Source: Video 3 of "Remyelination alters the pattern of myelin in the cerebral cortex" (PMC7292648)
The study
The authors use repeated in vivo two-photon imaging through a cranial window over the somatosensory cortex of living, anaesthetised adult mice to follow individual oligodendrocytes and myelin sheaths before, during and after feeding with cuprizone, a copper chelator used as a model of demyelination.

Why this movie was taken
It shows one region of a cuprizone-treated Mobp-EGFP mouse; a companion movie shows a mouse on sham diet. EGFP (shown in white) labels oligodendrocytes: cell bodies, cytoplasmic processes and myelin sheaths. The same region was imaged at baseline, over 3 weeks of cuprizone diet, then through 5 weeks of recovery on normal diet. Single panel; each image is a maximum intensity projection of a volume of about 156 x 156 x 84 µm. The time point is printed at top left, from "Baseline" to "5 weeks recovery"; there are about 11 distinct images, each held for many frames. Scale bar 25 µm.

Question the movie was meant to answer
What happens to individual oligodendrocytes in this cortical region over the cuprizone diet and the recovery period, and when and where?

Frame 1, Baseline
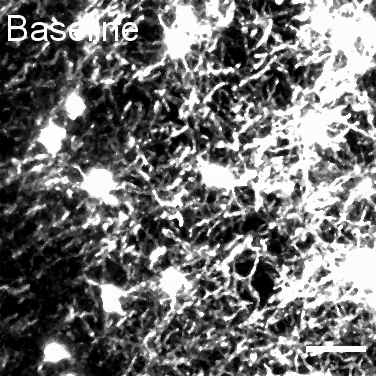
Mature oligodendrocytes in this patch of somatosensory cortex are maintaining an established myelin network before any cuprizone. Each cell extends fine processes to nearby axons and wraps segments of them in compact sheaths, which speed conduction and give the axon metabolic support. The Mobp promoter is active in differentiated, myelinating cells, so EGFP fills their somata, processes and sheaths. Neurons, vessels and oligodendrocyte precursors (OPCs) stay unlabelled.

At least ten bright somata are distinguishable, some with process stumps leaving the cell body, amid a dense mesh of thin, curving sheaths running in many directions. That is typical of grey matter, where myelination is patchy and many axons are only partly covered. Some sheaths or processes curve around dark gaps, probably neuronal somata or vessels. Labelling is denser on one side, but saturation and projection through 84 µm merge cells there, so true density is uncertain.

Cuprizone is known to kill mature oligodendrocytes while largely sparing OPCs, which can differentiate into replacements. The experiment asks which of these cells die, when, and whether new ones appear during recovery. A soma that disappears along with its sheaths would suggest death; a soma in a previously empty position would suggest a new cell. This single image shows no sign of degeneration.

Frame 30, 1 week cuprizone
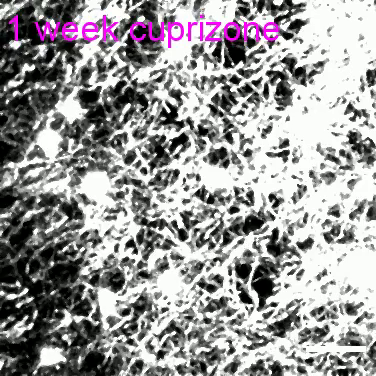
After one week of cuprizone, the oligodendrocytes here are still alive and holding their myelin. Every soma that could be separated at baseline on the sparser side and in the centre is still in place relative to its neighbours, including the close pair, the large cell beside them and the angular cell with its process stumps. Sheaths survive too: those curving around the paired dark gaps keep their course. The cell under the time label and the saturated dense side cannot be judged.

The mesh looks brighter and fuller everywhere, somata and sheaths alike. A uniform gain like this most likely reflects better signal or display scaling, so it is not evidence of new myelin, and it could hide subtle sheath thinning.

Survival at this stage fits a delayed toxicity. Copper depletion is thought to impair mitochondrial enzymes and stress these metabolically demanding cells before killing them, so they may already be injured, but EGFP would not report that.

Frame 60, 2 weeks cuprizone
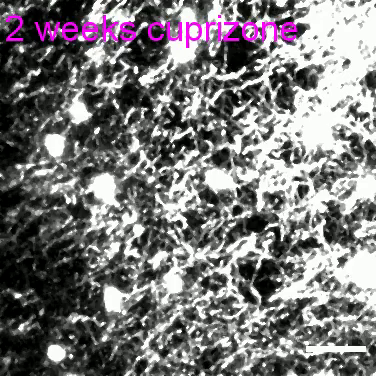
The oligodendrocytes here are still present after two weeks of cuprizone, but their cell bodies are now shrinking. Every soma followed on the sparser side and in the centre remains in place, so no death is evident among them. All seven have projected areas 13-38% smaller than at baseline, although the surrounding mesh is no dimmer than it was then. The isolated cell in the sparse corner, angular with short extensions a week ago, is now nearly round. Loss of signal therefore does not easily explain the compaction, although cuprizone could lower EGFP expression inside the cells. In other cortical imaging with this reporter, oligodendrocyte somata shrank before they died [PMC8072161], so this is probably an early sign of injury.

The myelin mesh gives no comparable warning. It looks thinner than at one week, but that image was unusually bright, and against baseline its brightness is about the same. Most sheaths keep their course, including those beside the paired dark gaps. Modest process withdrawal could be hidden in the dense projection. The cells thus appear to be stressed while their myelin still largely stands. Loss of these somata next week would support that reading; renewed swelling would weaken it.

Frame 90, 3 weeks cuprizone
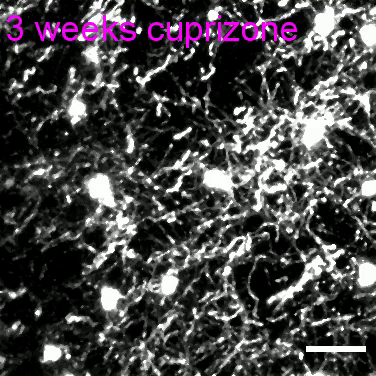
Oligodendrocyte death is now evident, and it is patchy. One cell of the close pair has gone, while its partner and the large cell beside them remain bright. The large soma partly hidden by the time label at two weeks also appears lost, and long sheaths crossing the tissue below it no longer show, leaving a large gap. Those sheaths may have belonged to it, but this projection cannot trace ownership.

Most other somata persist, but they are not healthy by size: the six followed survivors have projected areas 23-48% smaller than at baseline. The isolated corner cell shows a short extension again, yet it stays small, so it has not clearly recovered. Some myelin also persists, notably the sheath curving around the paired dark gaps.

The mesh thins widely and the saturated side resolves into separate cells. Lower signal probably contributes here, and may exaggerate the shrinkage, but dimming alone would not erase one bright soma beside an intact neighbour. Cumulative metabolic failure probably kills cells at different times; microglia are known to clear the debris but are unlabelled here.

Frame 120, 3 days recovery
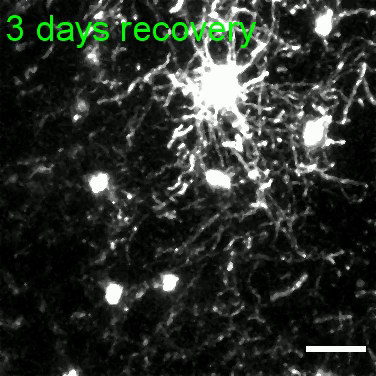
Death and replacement are now overlapping. A new oligodendrocyte has switched on Mobp-EGFP in the gap that held no soma at three weeks, radiating many processes, some ending in short tubes that may be young sheaths. A surviving cell is unlikely to have moved there, since its nearest neighbours keep their places. It was probably an unlabelled OPC that differentiated, perhaps freed by the loss of nearby mature cells. Its intense EGFP may reflect strong promoter activity in a young cell.

Cells injured during the diet keep dying after cuprizone stops. The isolated corner cell and several somata along the dense side are gone, and another soma has shrunk to dim fragments, as expected if the damage was already irreversible. Some survivors remain but look compact, with few visible processes. The mesh is much sparser, and only a shorter, dimmer stretch of the sheath beside the paired gaps persists. Display scaling to the bright new cell could exaggerate the myelin loss, but not the missing bright somata.

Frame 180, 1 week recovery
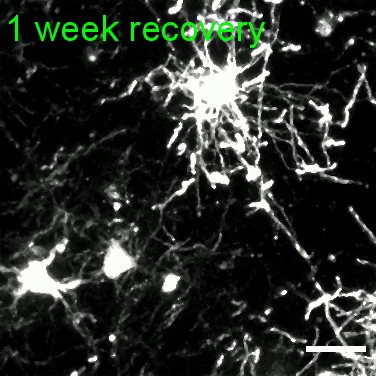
Replacement is accelerating while the injured generation keeps dying, and the five-day image separates the two. By five days two compact survivors had gone, one on the former dense side and one of the lower cells, and no further arbor had appeared. By one week two new oligodendrocytes stand near the small round survivor, which keeps its place: one fills a previously empty spot and extends thick, branching processes, and the other is angular with fine processes. The angular cell lies about 13 µm from the lower soma already missing at five days, so it is probably a new cell differentiated from a local OPC rather than the old one having moved. Dense processes and sheaths at the tissue corner near the scale bar, also absent at five days, suggest another new cell whose soma is not clear. Each arbor thus became visible within about two days.

A smooth round body about 6 µm across was present between the small survivor and that corner only at five days. It may be a short-lived new cell, a dying cell or a phagocyte carrying EGFP debris.

The first new cell persists, and its processes reach short tubes already present at three days, supporting their identity as young sheaths. The large cell below the former pair died between five days and one week, leaving fragments; another soma is a dim remnant, and the central survivor has shrunk. The old sheath beside the paired gaps and most residual mesh have cleared.

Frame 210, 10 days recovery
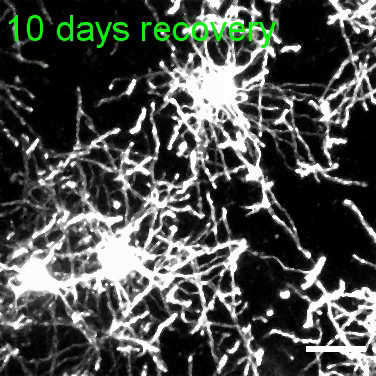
The angular cell has matured rapidly into a myelinating oligodendrocyte. In three days its sparse, faint processes gave way to a dense arbor ending in many short, bright tubes, probably young sheaths. This strongly supports its identity as a new cell, since injured survivors were losing processes. Rising EGFP probably revealed some existing branches, but the first new cell looks much the same, so display gain cannot explain the change. New oligodendrocytes in other systems likewise form most of their sheaths in a brief early window.

The first new cell fits that pattern: its sheaths largely hold their positions, suggesting stabilization. The thick-processed neighbour also persists, though its arbor now overlaps the angular cell's. Dense processes have appeared at the tissue corner beyond the first cell, probably from another new cell whose soma is not visible.

The last two followed baseline somata are no longer distinguishable. The central one, which had kept its place among the first new cell's processes while shrinking at each image since three weeks of cuprizone, has gone; only thin processes cross its position, so its death is fairly clear. The small round survivor is also missing, although bright tubes crossing its place could partly hide it. The dim soma remnant has cleared too.

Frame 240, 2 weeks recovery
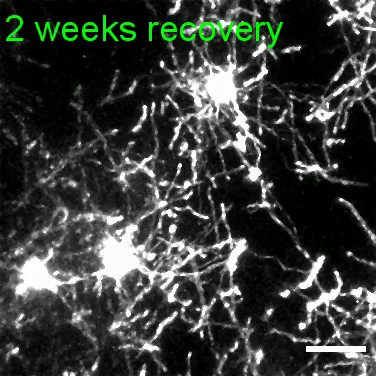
The new oligodendrocytes appear to have moved from rapid building to maintaining their sheaths. All three persist with their somata in place, and no new soma has appeared. Many short tubes between the first cell and the angular cell keep their positions and approximate lengths, including a branched cluster midway, so these probable sheaths have lasted several more days. This supports a brief window of sheath formation followed by stabilization. A few fine tips have changed, and one short tube stands out more clearly among the angular cell's processes, but small remodelling is hard to separate from altered depth or signal.

The arbors look thinner, most strongly around the thick-processed cell, where the tissue is also hazier. Weaker signal probably explains this rather than renewed demyelination, because thick tubes persist while faint branches drop out. The small round survivor does not re-emerge despite the fainter overlap, making its death more likely.

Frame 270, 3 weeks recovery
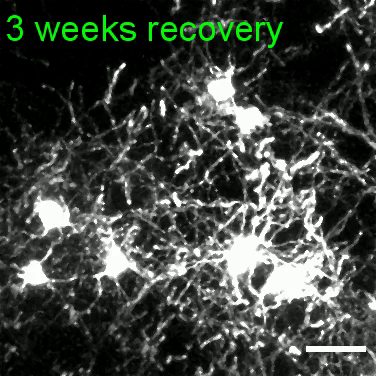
Four oligodendrocyte somata have appeared in positions that held none a week ago, which probably marks a second wave of replacement: one beside the first new cell, one near the thick-processed cell, and two large neighbours in the previously sparse area toward the scale bar. The three earlier replacements keep their places, so cell movement is an unlikely source. The two neighbours make the strongest case. They are intensely labelled, with dense arbors reaching short, thick tubes that are probably young sheaths, as in the earlier rapid building phase. The other two are more compact, so they could be new cells or cells brought into the imaged volume.

That caution matters because the sheath pattern changes far more this week than in the days before. Tubes that had held position up to two weeks are no longer recognisable across much of the tissue. The isolated long sheath and both corner tufts on the former dense side are gone too, and there crowding cannot hide them. Wholesale loss of new sheaths while their three parent somata survive would be surprising, and in the sham companion sheath patterns stay recognisable from image to image. A shift in imaged depth is therefore likely, though local pruning is possible. The older somata also look smaller and dimmer, perhaps from maturing promoter activity or the same shift.

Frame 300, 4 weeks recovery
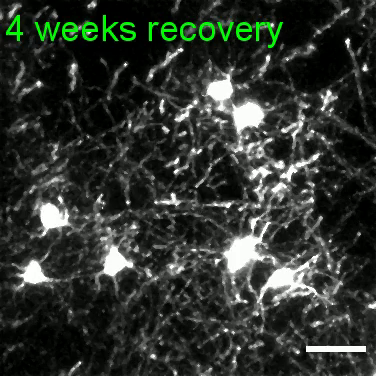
The replacement oligodendrocytes have survived another week and seem to be settling into a maintained state: all seven somata keep their places, and no eighth has appeared.

The two large neighbours change most. Their merged, saturated arbors have faded, leaving distinct somata, and the one nearer the scale bar now shows a compact body with a few tapering processes. Its bright outline shrinks more than those of the other somata, so general dimming is not a full explanation. Young cells probably lower their initially high Mobp-EGFP and may prune extra branches as they mature. Injury is less likely, since both keep organised processes.

Several stretches of sheath persist, notably the straight one crossing the tissue between the upper pair and the lower cells. Short bright tubes have also become visible in the formerly dark tissue below the time label, while most of the mesh dims. They could be new sheaths from a cell outside the volume, but a small depth shift could also expose them.

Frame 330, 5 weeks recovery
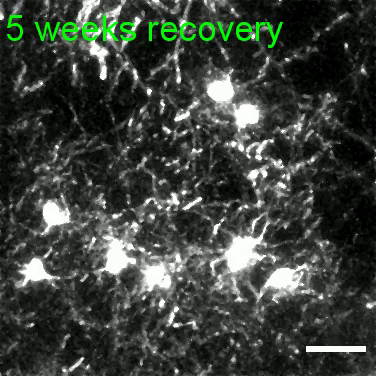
Oligodendrocyte replacement is still under way five weeks after cuprizone stopped. An eighth soma has appeared between the lower pair of cells and the large neighbours, where only fine mesh lay a week ago. All seven earlier replacements keep their places, so a local OPC probably differentiated there. Bright short tubes have appeared around it, including an oblique one above and an angled pair below. They are probably its young sheaths, although no connecting process can be traced.

The tubes below the time label have become thicker, branched and more numerous while much of the older mesh stays dim. This strengthens the case for another new cell outside the volume or hidden by the label, over a simple depth shift.

The straight sheath crossing the middle is now mostly indistinct, through remodelling or altered depth.

None of the baseline somata we could follow remains. With eight somata against at least ten at baseline, replacement looks substantial but incomplete, and the new cells form a differently arranged network.

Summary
Oligodendrocytes wrap cortical axons in sheaths, speeding conduction and supporting the axons. At baseline, at least ten Mobp-EGFP cells maintained a dense myelin mesh. All somata that could be followed survived two weeks of cuprizone, but by then they had shrunk while the mesh was no dimmer than at baseline. By three weeks, individual cells had vanished beside intact neighbours. Death continued after the diet ended, and the last two followed original cells were no longer distinguishable by 10 days of recovery.

Replacement overlapped this loss. One new cell appeared by 3 days and two more between 5 days and 1 week, probably from unlabelled OPCs. The angular cell built a dense arbor with probable sheaths between 1 week and 10 days. No soma appeared at 2 weeks, four did by 3 weeks, none at 4, and an eighth at 5. Many early tubes held position to 2 weeks, then much of the sheath pattern changed at 3 weeks, probably in part because the imaged depth shifted. Later arbors became compact or dim. The rebuilt network was sparser and differently arranged, but total myelin is hard to compare.

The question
The movie answers partly. It clearly shows that most, probably all, followed oligodendrocytes are lost, mainly between 3 weeks of cuprizone and 10 days of recovery, and that new somata appear by 3 days, 1, 3 and 5 weeks of recovery. Comparing 3 weeks cuprizone with 1 week recovery shows the turnover best. In the companion sham movie the baseline somata that can be followed stay in place over nine weeks while a few new cells join them, so the losses here are not ordinary turnover.

Loss spans the region, but the new somata lie outside the formerly dense side. Baseline saturation prevents an exact count there, and projection hides sheath ownership. The four somata at 3 weeks coincide with the probable depth change, so the two compact ones are less certain as new cells. The eighth soma lies about 6 µm from the lost small round survivor, so re-emergence is unlikely but not excluded. OPC origin and cause of death are inferred, and one region cannot establish rates.

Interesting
1. Replacement somata miss the formerly dense side. Five stood there at 3 weeks cuprizone and none at 5 weeks recovery, although tufts of new processes reached two of its corners between 1 and 2 weeks, probably from cells whose somata lay outside the volume. The absence is fairly sure within this volume, but the cause is not. Chance is plausible: a larger study found no strong correlation between local cell sparsity and death or regeneration [PMC8072161]. Test by imaging labelled OPCs through depth in several regions.

2. Somata shrink before they disappear. The followed cells were 13-38% smaller in projected area at 2 weeks cuprizone, before any of them had died, and the central survivor kept shrinking until it vanished. Other work found the same decline before death [PMC8072161]. Confidence is moderate, since lower EGFP could contribute. Test with a second cytoplasmic reporter and a death marker.

3. New cells start with bright, extensive arbors, then look smaller and dimmer. This also happens to a new cell in the sham movie, and new somata are known to shrink over weeks with or without cuprizone [PMC8072161], so it probably reflects maturation rather than injury. Confidence is moderate for the large neighbours at 4 weeks, since their change exceeds general dimming. Test with a constant second reporter, fixed imaging gain, and sheath tracing in the original stacks.

